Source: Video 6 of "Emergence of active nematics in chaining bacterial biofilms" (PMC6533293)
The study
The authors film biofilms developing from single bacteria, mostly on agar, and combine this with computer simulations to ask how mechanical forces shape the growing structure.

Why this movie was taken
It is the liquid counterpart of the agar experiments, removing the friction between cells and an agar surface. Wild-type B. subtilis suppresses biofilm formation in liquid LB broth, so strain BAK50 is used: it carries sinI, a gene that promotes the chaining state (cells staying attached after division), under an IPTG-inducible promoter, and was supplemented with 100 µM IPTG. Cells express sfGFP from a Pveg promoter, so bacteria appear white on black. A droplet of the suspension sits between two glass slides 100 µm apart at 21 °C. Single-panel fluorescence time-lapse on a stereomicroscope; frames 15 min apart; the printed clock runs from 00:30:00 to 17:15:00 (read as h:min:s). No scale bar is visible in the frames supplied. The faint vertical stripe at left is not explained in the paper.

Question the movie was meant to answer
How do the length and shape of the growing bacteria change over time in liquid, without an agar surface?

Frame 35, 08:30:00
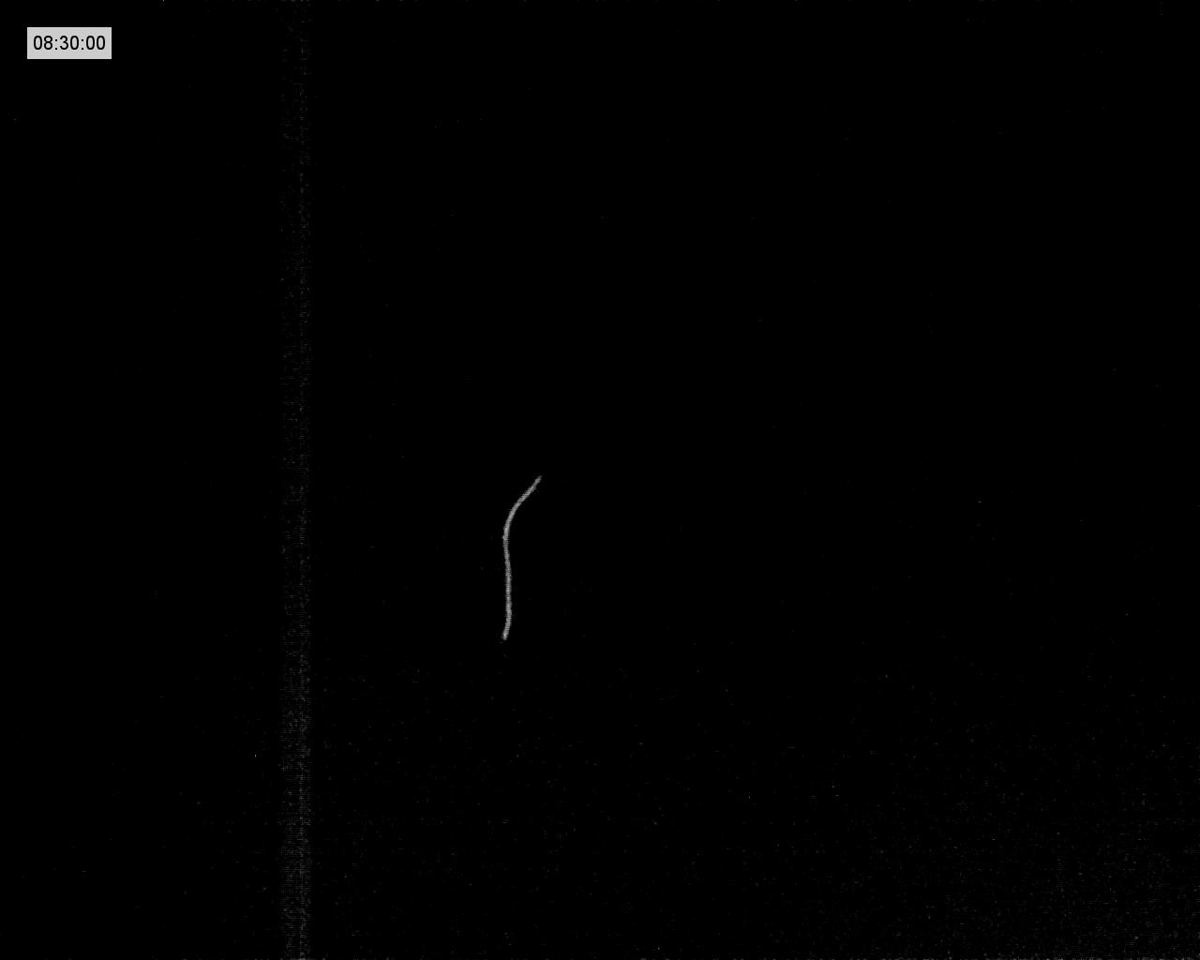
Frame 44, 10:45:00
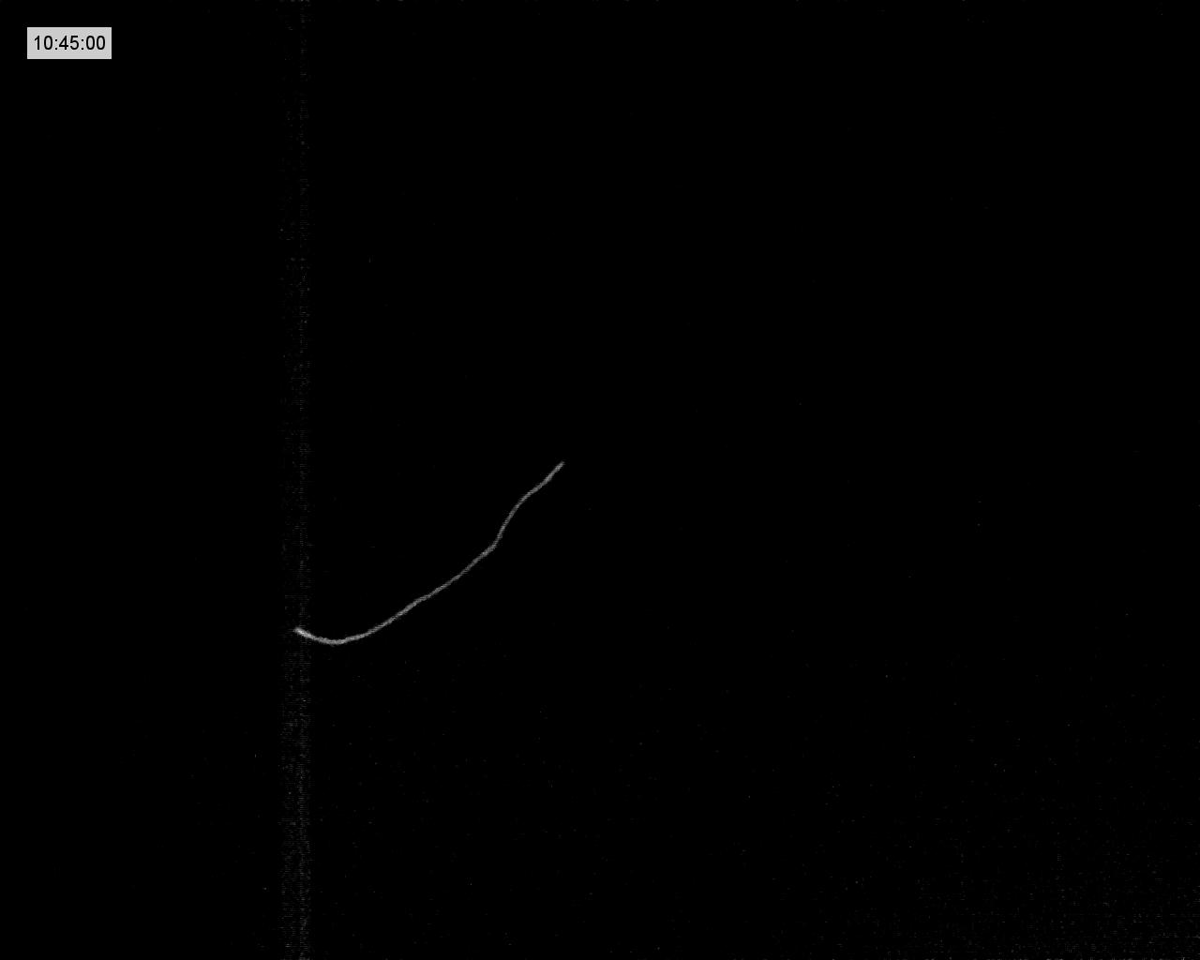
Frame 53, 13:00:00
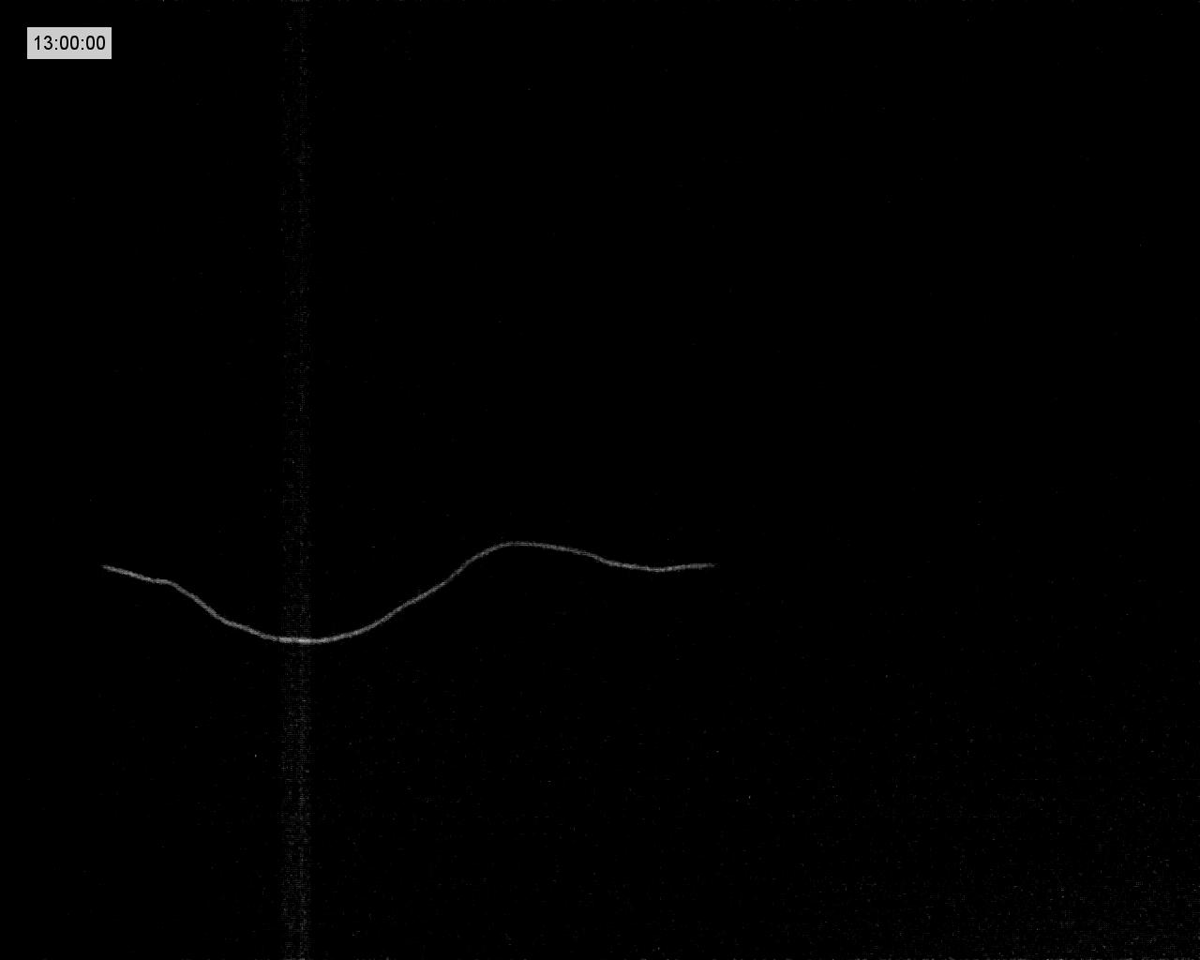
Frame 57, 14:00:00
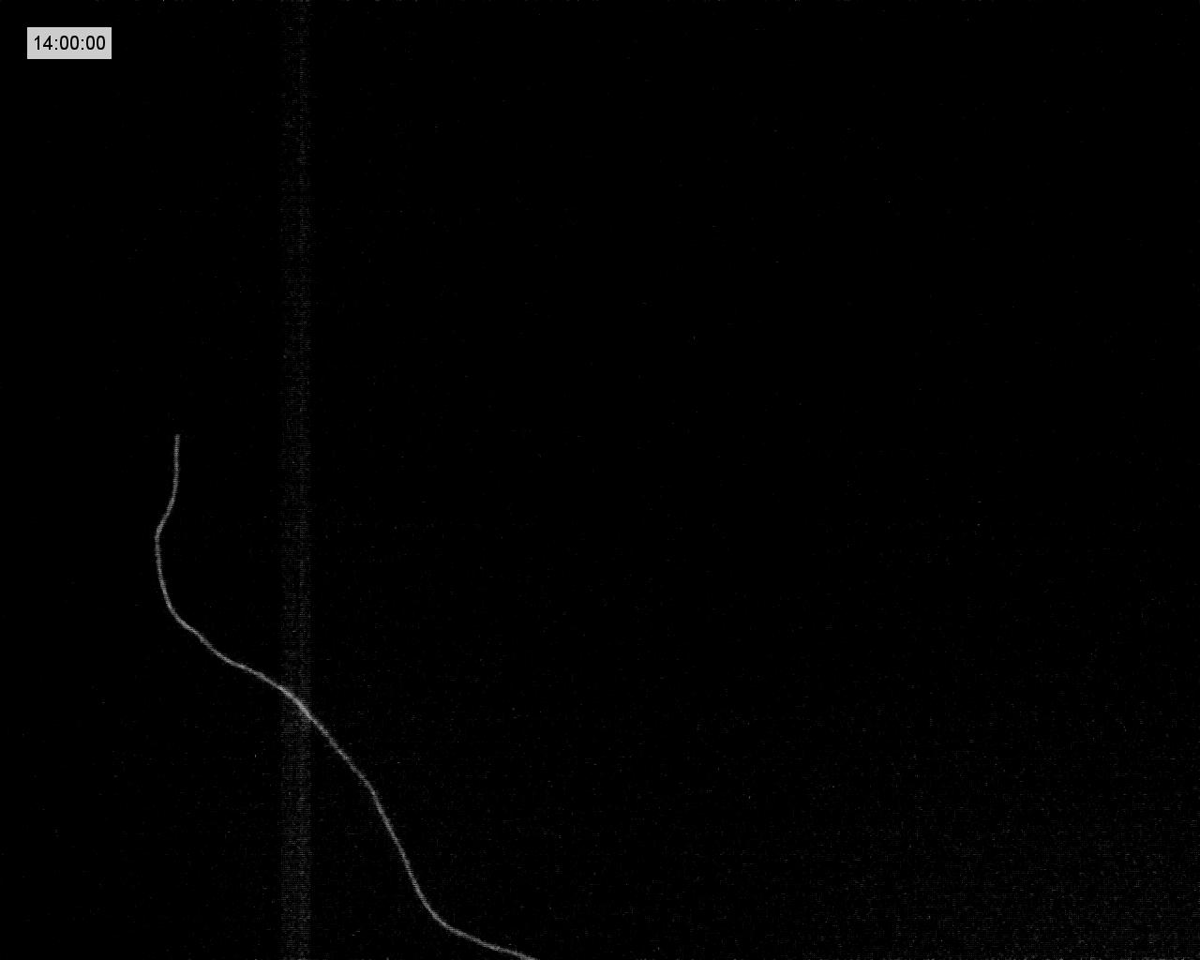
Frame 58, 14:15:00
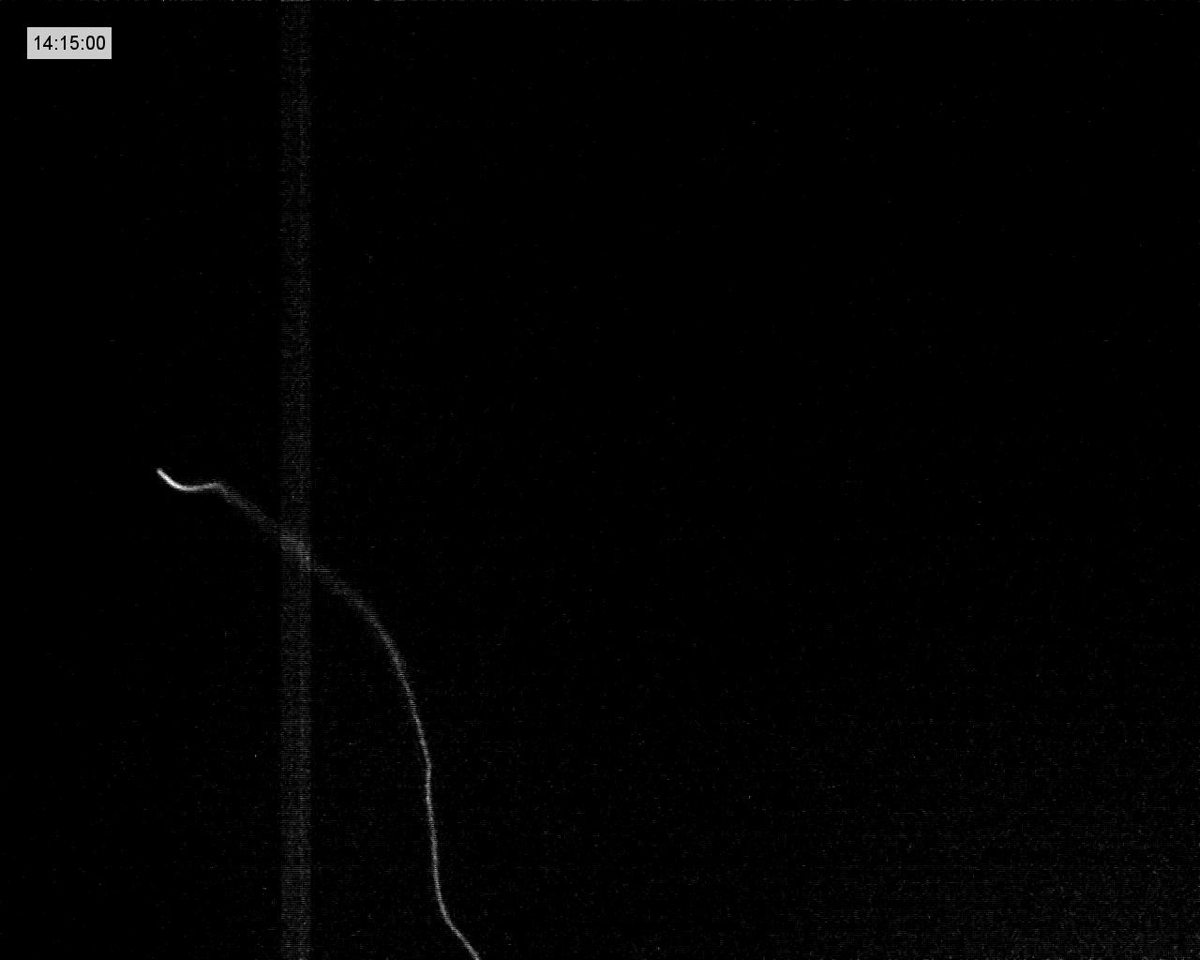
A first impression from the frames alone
The chain makes most of a full in-plane turn in one net rotational sense. Seen: between about 08:30 and 17:15 the long arm's direction goes through most of a full circle, clockwise as displayed. Most of the turn comes after 12:15, and there are backward steps (near 10:00 and 14:30 to 14:45). The notes treat these as separate swings, but together they have one net sense. Known: internal growth or twist cannot give a free filament net torque, so something outside supplies it. Inference: steady shear or circulation in the droplet is the default. A more interesting option is that growth makes the two halves of an irregular coil roll in opposite senses about the axis. Contact with one glass slide would turn this into opposite sideways motion and so a steady in-plane turn of fixed handedness. A bare thin filament would roll too slowly for this, so wide coils touching the glass would be needed. One chain cannot show a handedness bias.

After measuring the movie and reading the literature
Growing bacterial chain turns nearly full circle clockwise
One growing bacterial chain in liquid stays at one spot for about eleven hours and then, once loose, turns most of a circle clockwise in the image, most likely carried by liquid motion (not measured) rather than turned by its own growth.

The first reader saw a growing chain of Bacillus subtilis turn most of a circle in one net sense. For this one chain the pixels agree. Its end-to-end direction turns 327° clockwise as displayed between 08:30 and 17:15, in 27 of 35 steps; its two visible halves give 312° and 343°. The ends were not confused: no step exceeds 62°, and while one end is out of view the chain crosses the lower edge without a jump.

The test that would settle the cause, tracer beads with many chains, cannot be run on these files. Flow is therefore inferred, not seen.

Several measurements limit the claim. Before the chosen window, in frames 14 to 26, the chain turned 38° the other way. Over the whole movie the net is about 302° clockwise. The chance of so large a net turn from random signs is 0.0025 to 0.03 for the chosen window, but up to 0.13 for its second part. Late on, about half of the chain is outside the field, and parts leave focus, so the turn is a projection.

The turn has two phases. From the founding cell to about 10:45 one point of the image stays on the chain, though in the first hours only to about 5 pixels. A free cell of that size would be turned at random within minutes, so it was very probably stuck to a slide. This bears on the movie's purpose: in this one chain, the control without agar friction was apparently held at one point for most of its first eleven hours. After release, frames 50 to 70 give 292°.

An end then moves up to 588 pixels in 15 minutes, where growth would give about 39. That is how a flexible thread behaves when slow liquid motion carries it; I put this at about 80%. Brownian turning is too small at the assumed scale. The rolling-coil idea needs wide coils on the glass, and none is seen.

Movie 7, also liquid, nets about 260° clockwise at first, but in only 13 of 24 steps, and later has counterclockwise stretches before it comes to rest. A chain on agar does not turn.

The paper reports neither turn nor attachment in its text, in Fig. 2g-h, or in Supplementary Figures 5 and 7. The nearest paper I opened, PMC6274349, shows surface-held bacterial filaments oriented by a known flow. What remains new is one measured case. The observation is real but ordinary.

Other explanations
1. Growth-driven rolling of a coil on a slide (first reader's option). FOR: net clockwise in both liquid movies' chosen windows (2 of 2, one weak); paper reports supercoiling later. AGAINST: no wide coil seen, in-focus width about 4 px; jumps up to about 15 times growth; 38° the other way in frames 14-26; little net turn while held; movie 7 has counterclockwise stretches. Untested: nearest slide, other chains. About 4%.
2. Brownian turning. FOR: irregular steps; p rises to 0.13 for frames 50-70 in blocks of 6. AGAINST: expected turn several times too small for a long chain, scale assumed. About 5%.
3. End swap or aliasing. FOR: 15 min sampling, end out of field. AGAINST: steps of 62° or less, continuous edge crossing, hooked end. About 5%.
4. Stage or camera motion. FOR: the shift at 45-46 could in principle include a stage move. AGAINST: translation cannot rotate a chain; shape changes; stripe fixed. Under 2%.
5. Residual swimming. FOR: not measured. AGAINST: sinI favours chaining over motility (Fig. 2f). About 4%.

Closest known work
Nearest opened: PMC6274349 (in part): surface-bound filamentous E. coli keep position under imposed flow, elongate, and lie along the flow. Same: a held filament growing in liquid and oriented by shear. Differs: known flow, filaments of single cells, no near-full turn in the passages read.
PMC13534694 (in part): E. coli chains from one cell stay attached in flow and break before detaching. Differs: species, imposed flow, no turning measured.
PMC12956854 (in part): gliding cyanobacterial filaments turn with fixed handedness through axial rotation and surface drag. Same idea as the rolling option; differs: active gliding.
PMC13506060 (in part): chains growing in liquid crystal buckle; no such turn in passages read.
PMC12056559 (abstract only): simulated pinned motor-driven filament rotates or beats.
From memory, untested: Mendelson's work on growth-driven motions of B. subtilis macrofibres on surfaces; searches did not find it.
Left as new: only the measured turn and the early hold of this one chain.

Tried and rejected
First tracing took corner noise and the stripe for chain in several frames; replaced by checks (39 stopped at frame 44, where its blob filter found nothing; 44 onward is). Polar registration of movie 7 before frame 43 mostly had correlation near or below 0.5 and was not used for early turning. Speck tracking cannot measure flow. Fig. 2g could not be matched to a frame, so micrometre values are assumed ranges.

